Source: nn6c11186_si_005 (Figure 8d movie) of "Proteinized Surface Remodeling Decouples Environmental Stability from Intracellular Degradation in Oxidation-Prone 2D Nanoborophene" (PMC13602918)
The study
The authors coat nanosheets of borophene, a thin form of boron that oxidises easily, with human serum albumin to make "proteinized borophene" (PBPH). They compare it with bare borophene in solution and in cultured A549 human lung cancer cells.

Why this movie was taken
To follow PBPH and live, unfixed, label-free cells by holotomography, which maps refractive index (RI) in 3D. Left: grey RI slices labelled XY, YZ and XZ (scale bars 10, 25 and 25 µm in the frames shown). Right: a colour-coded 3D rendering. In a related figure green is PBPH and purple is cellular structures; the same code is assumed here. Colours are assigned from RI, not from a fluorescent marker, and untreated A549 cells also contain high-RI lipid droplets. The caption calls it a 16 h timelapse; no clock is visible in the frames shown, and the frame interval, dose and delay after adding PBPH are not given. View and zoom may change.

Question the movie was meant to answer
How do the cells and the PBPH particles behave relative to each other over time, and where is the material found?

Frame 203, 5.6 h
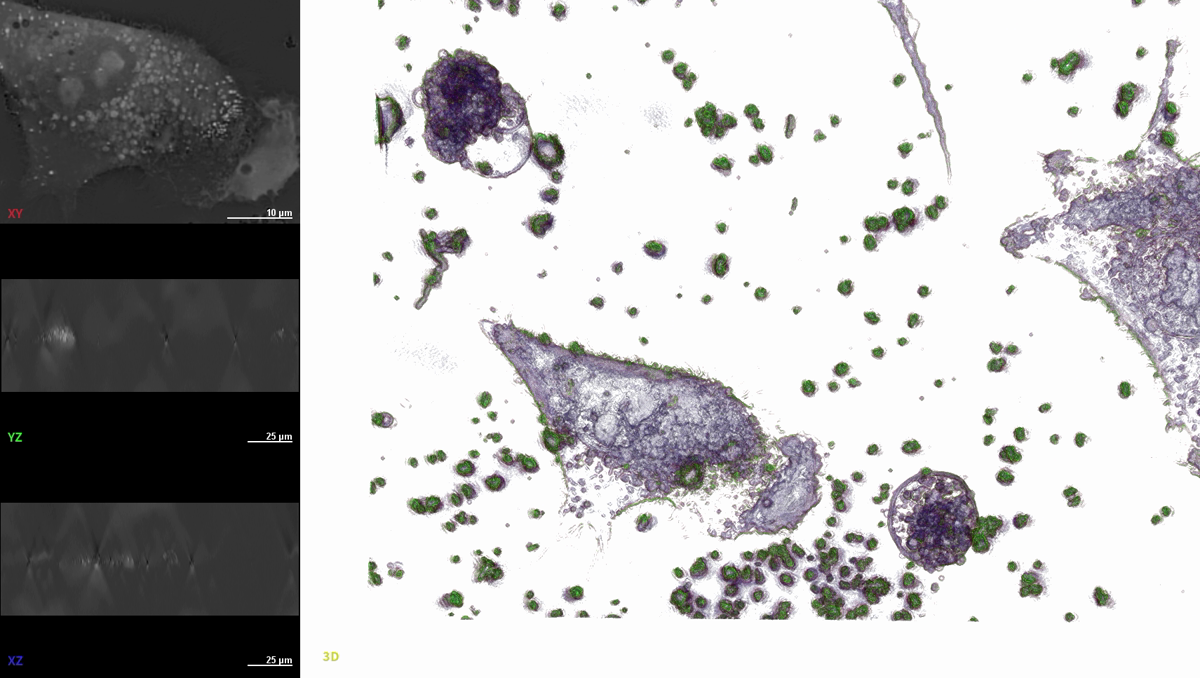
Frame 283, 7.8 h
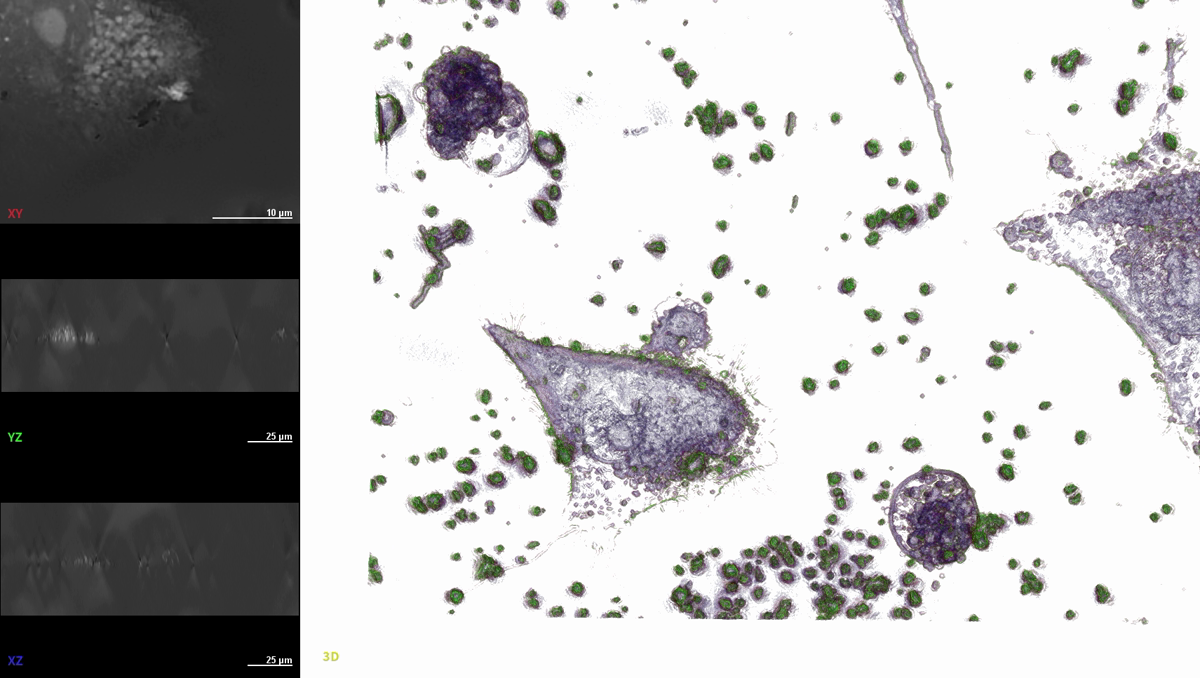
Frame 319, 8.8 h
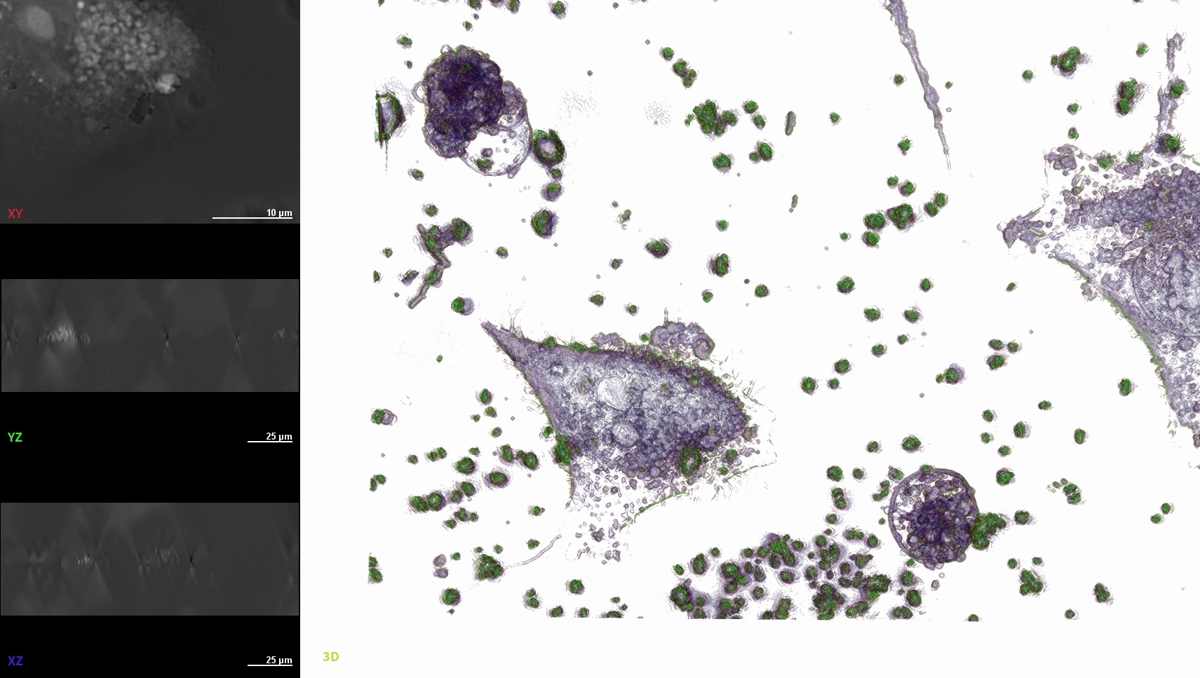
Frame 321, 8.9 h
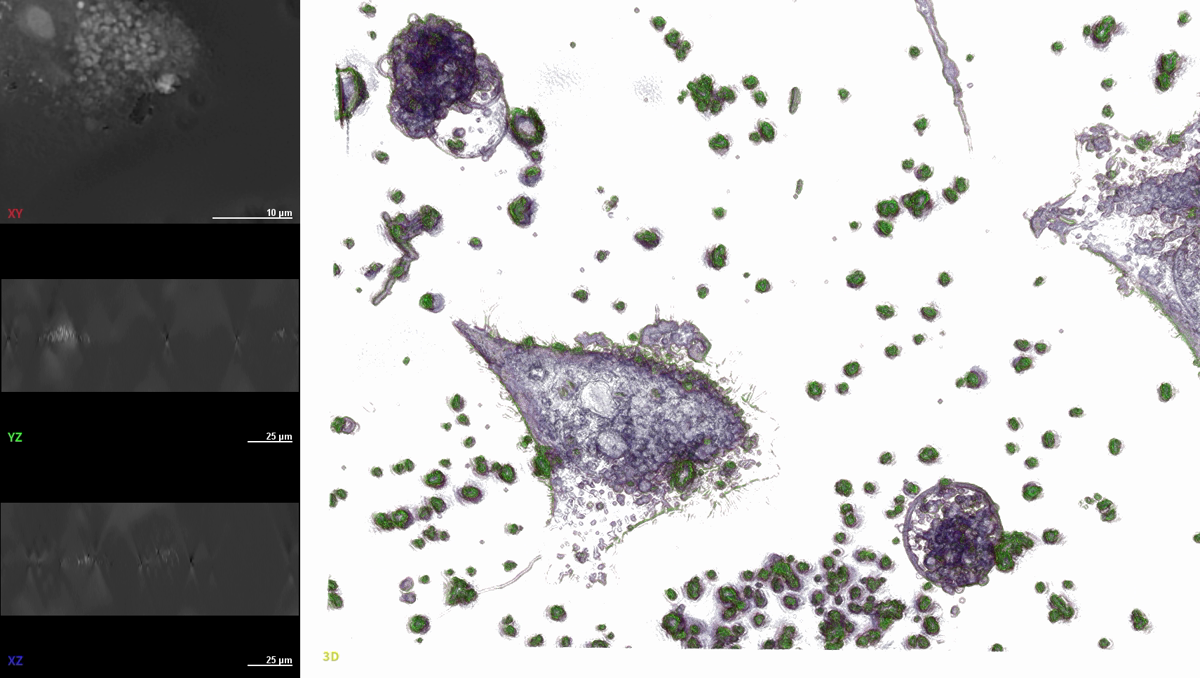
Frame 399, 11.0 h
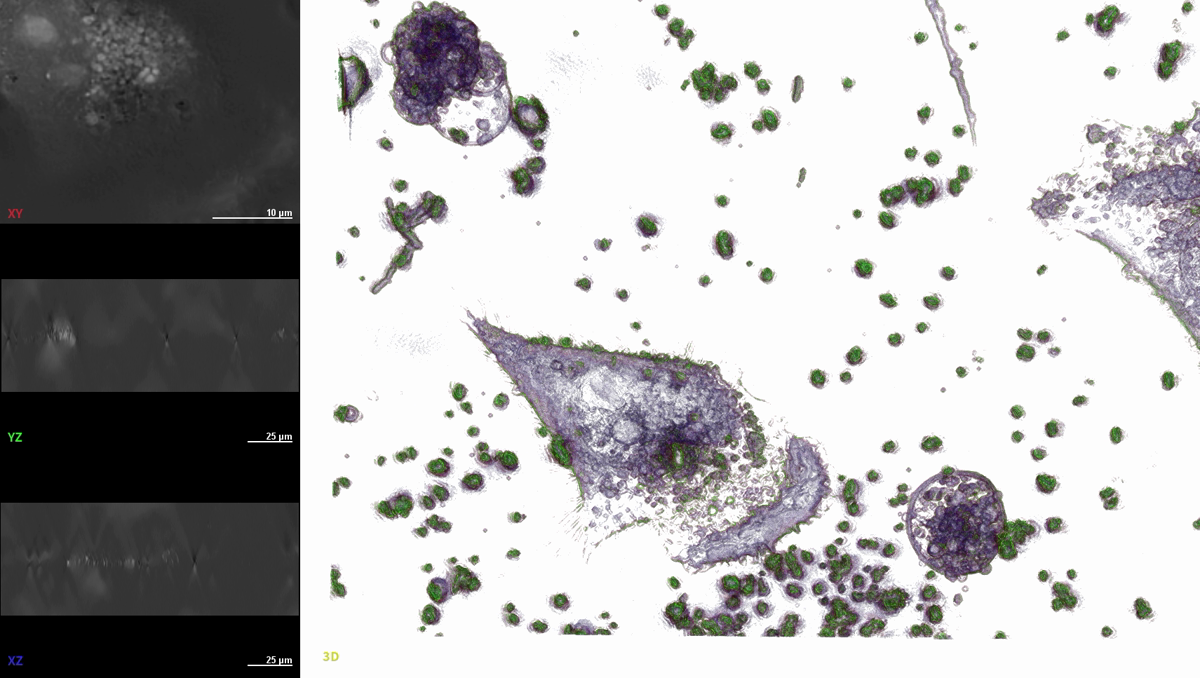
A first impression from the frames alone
The central cell's ruffle appears to circle its edge twice, in the same direction, with a recurrence of about one hour. The notes describe lateral waves but not their repetition. Seen: the lamellipodium lies low near 4.1-5.0 h, at the blunt end at 5.9 h, on the upper margin at 6.8 h, and as a compact knob there at 7.8-8.2 h. A new sheet then repeats the course: low at 9.6-11.0 h, blunt end at 11.9 h, upper margin at 12.8 h, compact knob at 14.1 h. Corresponding stages are about 6 label-hours apart, or roughly 60 min by the matched clock (12 min per 2 min-step block is not assumed; the whole live run of 3.9-16.0 h is taken as about 122 min). Both passes run in the same sense and neither is seen reversing. Inference: the cortex may behave as an excitable medium with a refractory period and a persistent handedness, so that the cell reorients repeatedly instead of keeping a front. Two passes in one cell cannot establish periodicity or chirality.

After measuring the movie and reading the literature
One lung cancer cell's ruffle swings side to side
In one lung cancer cell the thin sheet pushed out at the edge did not keep circling in one direction: over five and a half hours it swapped between the two sides of one blunt end roughly once an hour, sliding continuously the opposite way in at least one of the swaps.

What cannot be settled comes first: everything about timing rests on one cell. There is no untreated movie, the bare-borophene movie opened has its focal plane above the adherent edge, and no molecule was imaged.

The central cell repeatedly pushes out a broad thin sheet from its blunt end. The first reader saw it move from the low side round to the upper side twice and suggested a circling ruffle with fixed handedness and a one-hour recurrence.

Inside the clip that is largely right, 2 of 2 passes. The live part has 61 acquisition steps, and matching the neighbouring cell to si_010 places it at about 09:58-12:00 with 2-min steps. Yet the first sweep covers only about 140 degrees of front, and the second is a handover: an upper sheet starts while the low one remains.

The decisive test is si_004, the same cell from 06:30 to 12:00 with a burnt-in clock. I registered 166 time points on the particles, segmented the sheet and plotted its angle. Obligatory handedness fails: from 08:46 to 09:18 the sheet slides continuously the other way, from +47 to -77 degrees (r = -0.97). Of nine episodes, which I chose after seeing the kymograph, six drift one way and three the other, so a weak bias is neither shown nor excluded.

The recurrence survives. The side index has autocorrelation peaks at 58, 110 and 170 min (AR(1) p = 0.018, one setting), seen in 7 of 7 settings. Low-to-upper intervals are 34, 62, 46, 62 and 56 min. The short first interval, the early excursion that barely reaches the midline, and body-rim pixels near 08:00 and 10:40 count against a strict clock.

The best reading is a slow seesaw between two protrusive corners. That is seen. The cause is not: excitable actin with local inhibition is plausible from PMC3914813 and PMC3305346, but untested. Other cells do not establish generality: the si_012 cell switches sides within 40 min without a measurable period, while in si_009 a ruffled mass stays on one margin in the sampled frames.

The source text and supplement text found do not mention ruffle position or timing; figure images were not available. The nearest opened paper, PMC3305346, already shows alternating, travelling protrusions in Dictyostelium. What is new is only the slow, roughly hourly version in one carcinoma cell. Kymographs of many untreated A549 cells would decide whether it is general.

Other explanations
1. Persistent one-way rotation (the reader's idea): for it, 2 of 2 passes in the clip and 6 of 9 drifts. Against it, the 08:46-09:18 reverse pass, 3 of 9 opposite drifts, the handover and no passage round the rear. Obligatory handedness 0.03; a statistical bias cannot be judged.
2. Irregular alternation at the two free corners that looks periodic by chance: for it, one cell, intervals of 34-62 min. Against it, AR(1) p = 0.018 and peaks in 7 of 7 settings, but AR(1) is not a model of mutually exclusive sites and p was computed for one setting. Likelihood 0.5.
3. Shape and adhesion: concave sides and tail anchored, so only the blunt end protrudes. Explains where, not when; not tested. Contributor 0.7.
4. PBPH contact or uptake drives the switching: the dense particle patch lies near the low side, yet both sides are used. No control is usable. Likelihood 0.1, untested.
5. Artefact of focus, drift, camera rotation or repeated frames: the camera rotates only before frame 136 and the live steps are separate acquisitions; grey slices in si_004 show the same sheets, with pans registered. These are the same recording rendered differently, not an independent experiment. Likelihood 0.03.

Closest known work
Nearest opened: PMC3305346, Dictyostelium protrusions on roughly alternating sides that travel as waves. Same: imperfect left-right alternation with lateral travel. Differs: fast amoeboid cells.
Also opened: PMC3914813, model and review of transient lamellipodia: repeated formation, travel round the perimeter, excitability with a refractory period; whole-lamellipodium cycles of about 10-18 min.
Abstracts only, not opened: PMC3310873 (excitable cortex and memory, alternating pseudopods), PMC2920832 (alternating pseudopod splitting), PMC12757058 (seesaw oscillations of competing protrusions on networks), PMC7153896 (quasi-periodic reversal on microlanes).
Left as new: one carcinoma cell on glass with roughly hourly two-corner alternation and both directions of sliding. One A549-specific search found no such report; that is thin evidence of absence.

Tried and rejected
Library phase correlation failed; replaced by FFT matching of dark particles. The first kymograph lost detached sheets (gaps); nearby components were then kept, which also admits some body-rim pixels. One-way rotation tested by episode slopes and rejected as obligatory. Sensitivity checked in 7 settings for the ACF and switches, not for the p value. Bare-BPH control unusable. Needed but not run: kymograph of a second cell, untreated cells, a null with mutually exclusive sites, molecular markers. Not opened (5-movie limit): si_003, 006, 007, 008, 011. si_004 has no frames before 06:30.

